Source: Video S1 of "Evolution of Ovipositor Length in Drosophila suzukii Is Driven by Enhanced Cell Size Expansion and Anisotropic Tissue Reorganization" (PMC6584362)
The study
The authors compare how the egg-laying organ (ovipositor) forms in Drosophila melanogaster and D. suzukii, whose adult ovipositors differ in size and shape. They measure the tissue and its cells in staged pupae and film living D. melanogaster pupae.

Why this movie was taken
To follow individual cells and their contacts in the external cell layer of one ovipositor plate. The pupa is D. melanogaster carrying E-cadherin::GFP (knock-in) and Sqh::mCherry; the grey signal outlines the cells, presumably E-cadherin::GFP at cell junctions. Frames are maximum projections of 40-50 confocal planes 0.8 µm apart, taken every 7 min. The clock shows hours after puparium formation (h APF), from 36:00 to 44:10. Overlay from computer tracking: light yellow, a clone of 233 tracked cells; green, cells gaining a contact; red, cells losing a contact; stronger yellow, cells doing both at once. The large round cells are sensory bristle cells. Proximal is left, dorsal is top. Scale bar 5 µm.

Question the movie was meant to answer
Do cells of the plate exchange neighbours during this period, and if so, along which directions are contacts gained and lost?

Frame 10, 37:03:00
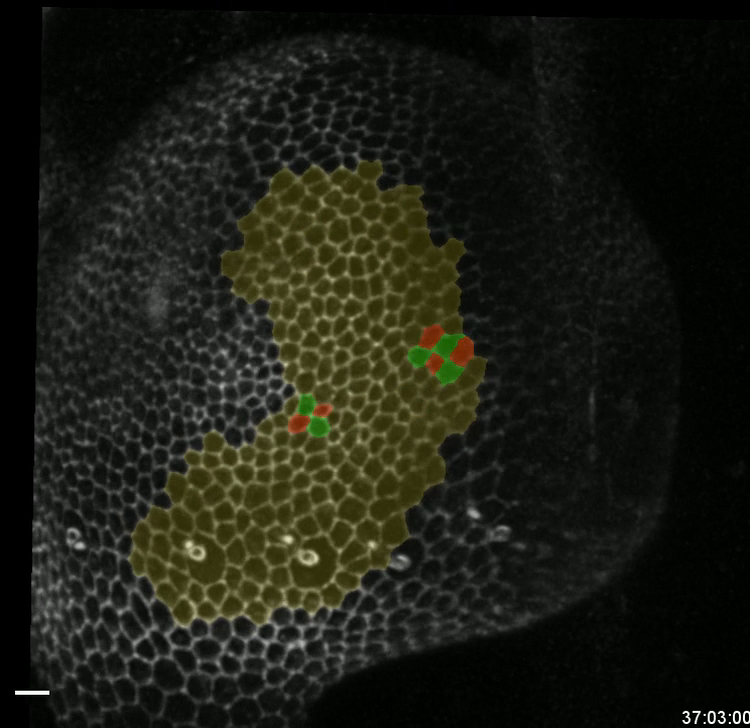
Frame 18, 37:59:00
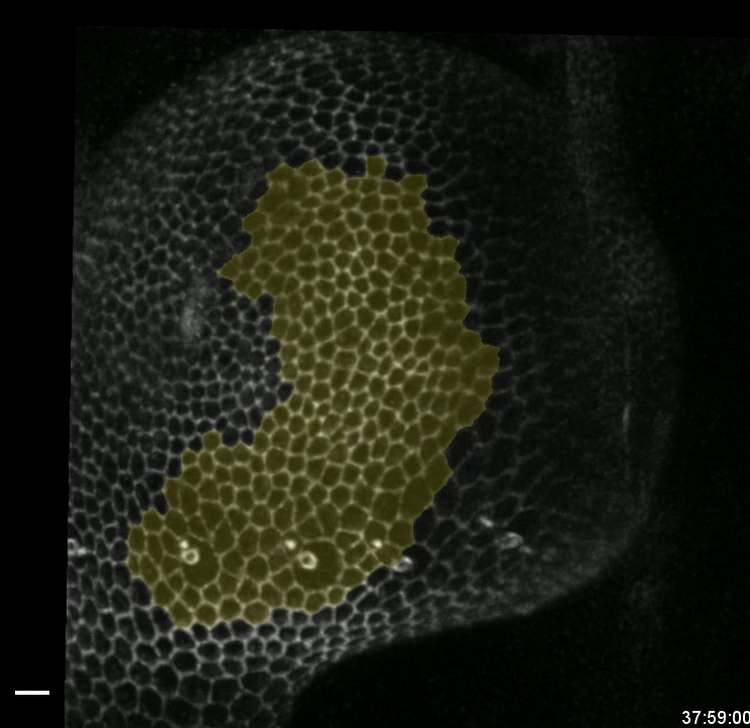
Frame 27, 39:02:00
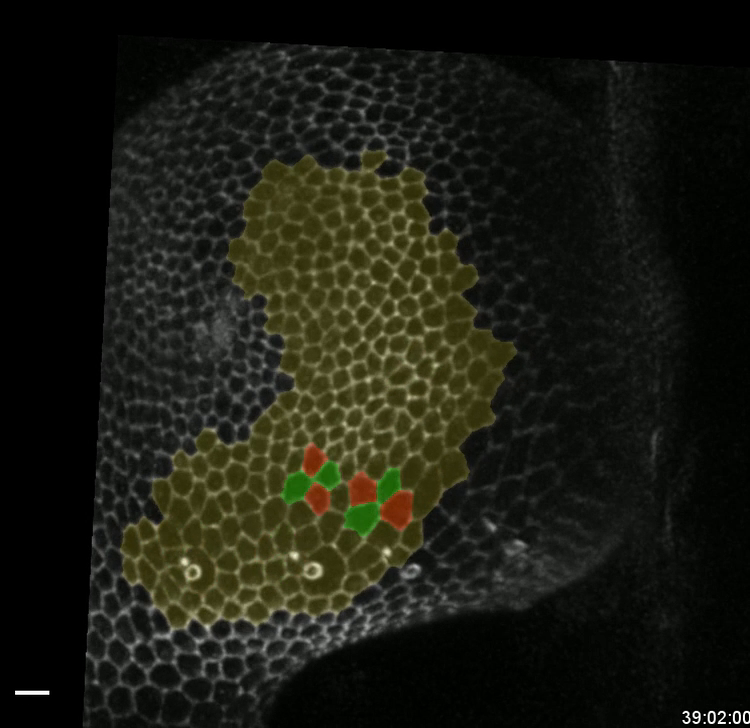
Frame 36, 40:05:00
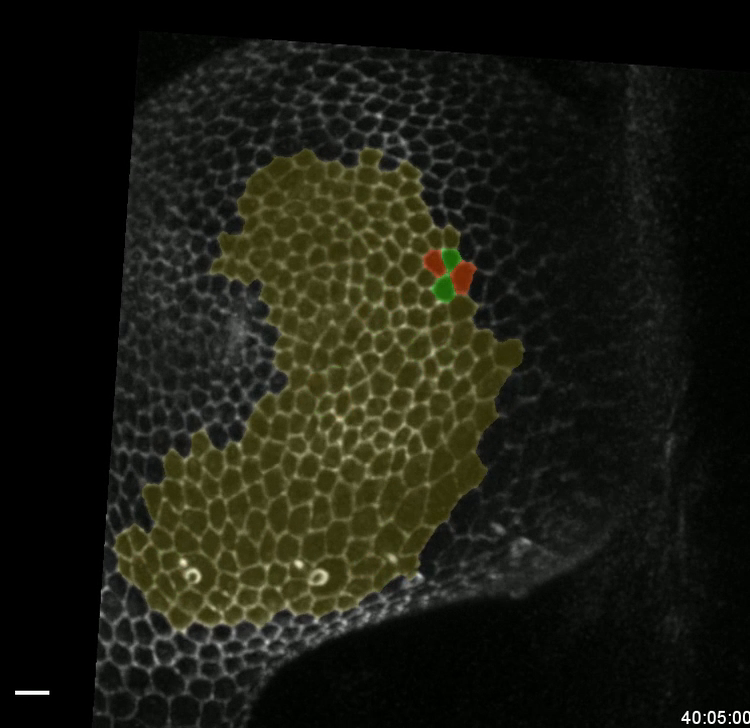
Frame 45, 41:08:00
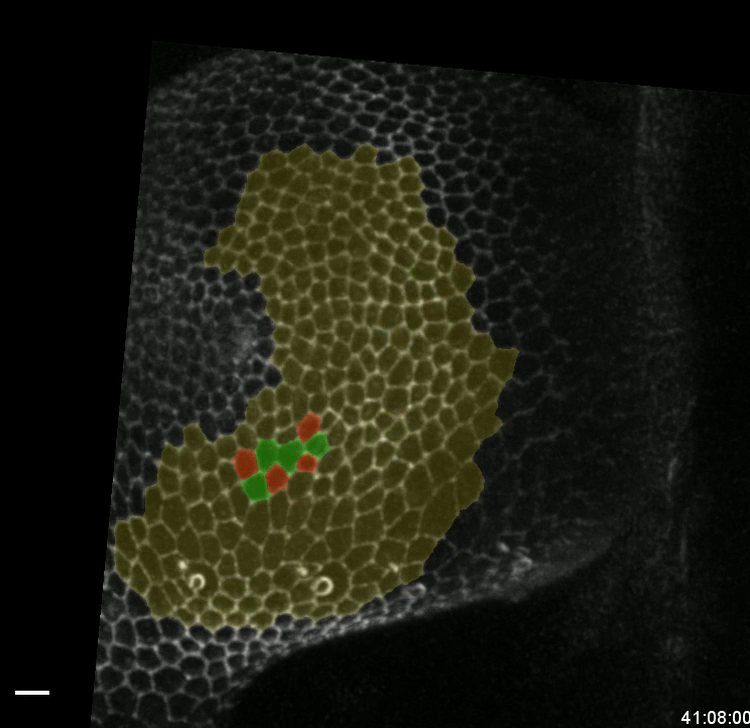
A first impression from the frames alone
The untracked margin folds or rolls while exchanges are most biased and ventral cells stretch. Seen: the rounded ventrodistal rim at 36-38 h gives way to a straight oblique edge by about 40-41 h. Cells beyond the patch become thin, stacked outlines along it, and the dark space under the edge grows. The distal bristle rings outside the patch turn into streaks. The rim moves far more relative to the patch than the patch deforms. The timing overlaps the 38-40 h exchange bias and dorsoventral elongation of cells above the bristles. Inference: margin folding, rolling or retraction could orient stress in the blade face, making the tracked cells partly passive followers of morphogenesis outside the tracked area. Whole-organ tilting is an alternative.

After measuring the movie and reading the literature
Ovipositor edge turns under, leaving bristles at rim
In two filmed fly pupae, tissue just below the bristle row of the egg-laying plate flattens against the edge until the bristles sit at the rim, but the films cannot show its true depth or whether it affects the cell rearrangements in the plate.

What cannot be settled comes first. Separating a fold from a tilt needs the z-stacks, and testing cause needs the margin to be cut. Neither is possible with these projections.

What is seen is clear. At 36 h several rows of ordinary cells lie below the bristle row. Over the next four and a half hours they flatten into thin outlines, the rounded ventrodistal edge becomes a straight oblique one, and the bristles come to lie close to it. Below the third bristle the visible strip falls from 114 to 13 px. The rim moves fastest at the very start and stops by about 40.7 h, so the process begins before the first reader's window. It also occurs in the first animal of Video S2, where both bristles followed approach the edge. That is two animals of two. Most of the strip is not seen to leave: of 161 points followed, 27 lie beyond the silhouette by 41 h and most of the rest crowd at the rim, although tracking at an edge is unreliable.

I favour local bending as the plate edge forms, at about 55%. Face and margin tissue converge on a line below the bristles, the dorsal side opens little, and cells above the bristles lengthen dorsoventrally where tilting away should shorten them. The authors' fixed plates show a broad ventral field at 36 h and a narrow strip at 48 h. Against this, the margin also shrinks along the other axis, the organ turns in the image plane, and depth is unmeasured. Tilting and contraction probably contribute.

The claim that the margin drives the exchanges is untested, and the evidence is mixed. In ventral cells, 12 of 14 recovered exchanges bring dorsal and ventral neighbours together while the rim moves, against 5 of 10 afterwards (p=0.085). Over the whole patch the figures are 17 of 25 and 19 of 31 (p=0.78), and exchanges are more frequent after the rim stops. I recovered about half of the published events. The ventral exchanges narrow the plate while the same region's cells lengthen across it, which a simple ventral pull would not predict. Exchanges opposing tissue shear are known in the pupal wing and were suggested there to be autonomous.

The source paper already describes plates projecting out, possible rolling around the contour, and traction from the abdomen. What is added is a time course for the edge in one animal with a repeat in another. It is ordinary morphogenesis of modest interest.

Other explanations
1. Whole-organ roll or tilt about PD, about 25% as the main cause, likely a contributor. For: registration shows 7.5 degrees of in-plane turning and a large shift; the authors report traction toward the abdomen; point shifts above the patch are dorsal, the same direction as the ventral margin. Against: little dorsal opening, DV lengthening above the bristles, convergence at the edge. Not excluded.

2. In-plane contraction of margin cells, about 15%. For: -20% PD as well as -52% DV, and most points stay in view. Against: outlines become slivers at a sharp silhouette and bristle rings become streaks, as in oblique view.

3. Registration, focus or threshold artefact, under 5%. Unregistered Video S2 shows the same, and patch-to-rim distance is insensitive to registration.

4. External PD traction from the organ's base, the authors' idea. Compatible with PD-lengthening exchanges; does not alone explain DV cell elongation. Untested.

5. Autonomous exchanges in the face. Fits exchanges and cell shape opposing each other, with a precedent in the pupal wing. Untested.

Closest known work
Nearest: PMC6584362 (source, opened). Same tissue, suggests rolling and external traction. New here: the course of margin narrowing in one animal, its repeat in a second, and the comparison with exchange direction.

PMC4574473 (opened at passages): pupal wing. Hinge contraction and Dumpy anchoring at the margin orient stress; exchanges working against tissue shear are suggested to be autonomous. Same question of external versus autonomous causes; differs in tissue, source of force, and in having cut and mutant tests.

PMC9331688 (opened at passages): inner ovipositor trichomes at 44-48 h; no edge turning in the passages read.

PMC10897427 and PMC6035286: search abstracts only; 3D remodelling of wing and leg.

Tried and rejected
My first wording, that the strip slides out of view, was dropped: only 11 of 161 seeded points are outside the silhouette at 40 h and 27 at 41 h, the rest crowd at the rim. The claim that exchange timing simply contradicts the idea was narrowed, because the ventral subset leans toward it (12 of 14 against 5 of 10).

A suggestion that turning-under explains the fall in cells per column was also dropped: the plates in Figs S2H and S3 appear segmented only down to about the bristle row at 36 h, so the lost strip was probably not counted.

Dorsal rim tracking was clipped by the registration border. An overlay-colour detector over-counted and was replaced by geometric matching, which recovers about half the events. Watershed gives 238-255 objects for 233 cells. The Video S2 silhouette mask merged with other tissue. In Video S2 the flow-tracked face moves left with the rim while bristle points lag, which fits bristles nearing the rim, but that flow was not validated. Literature searches: checks.

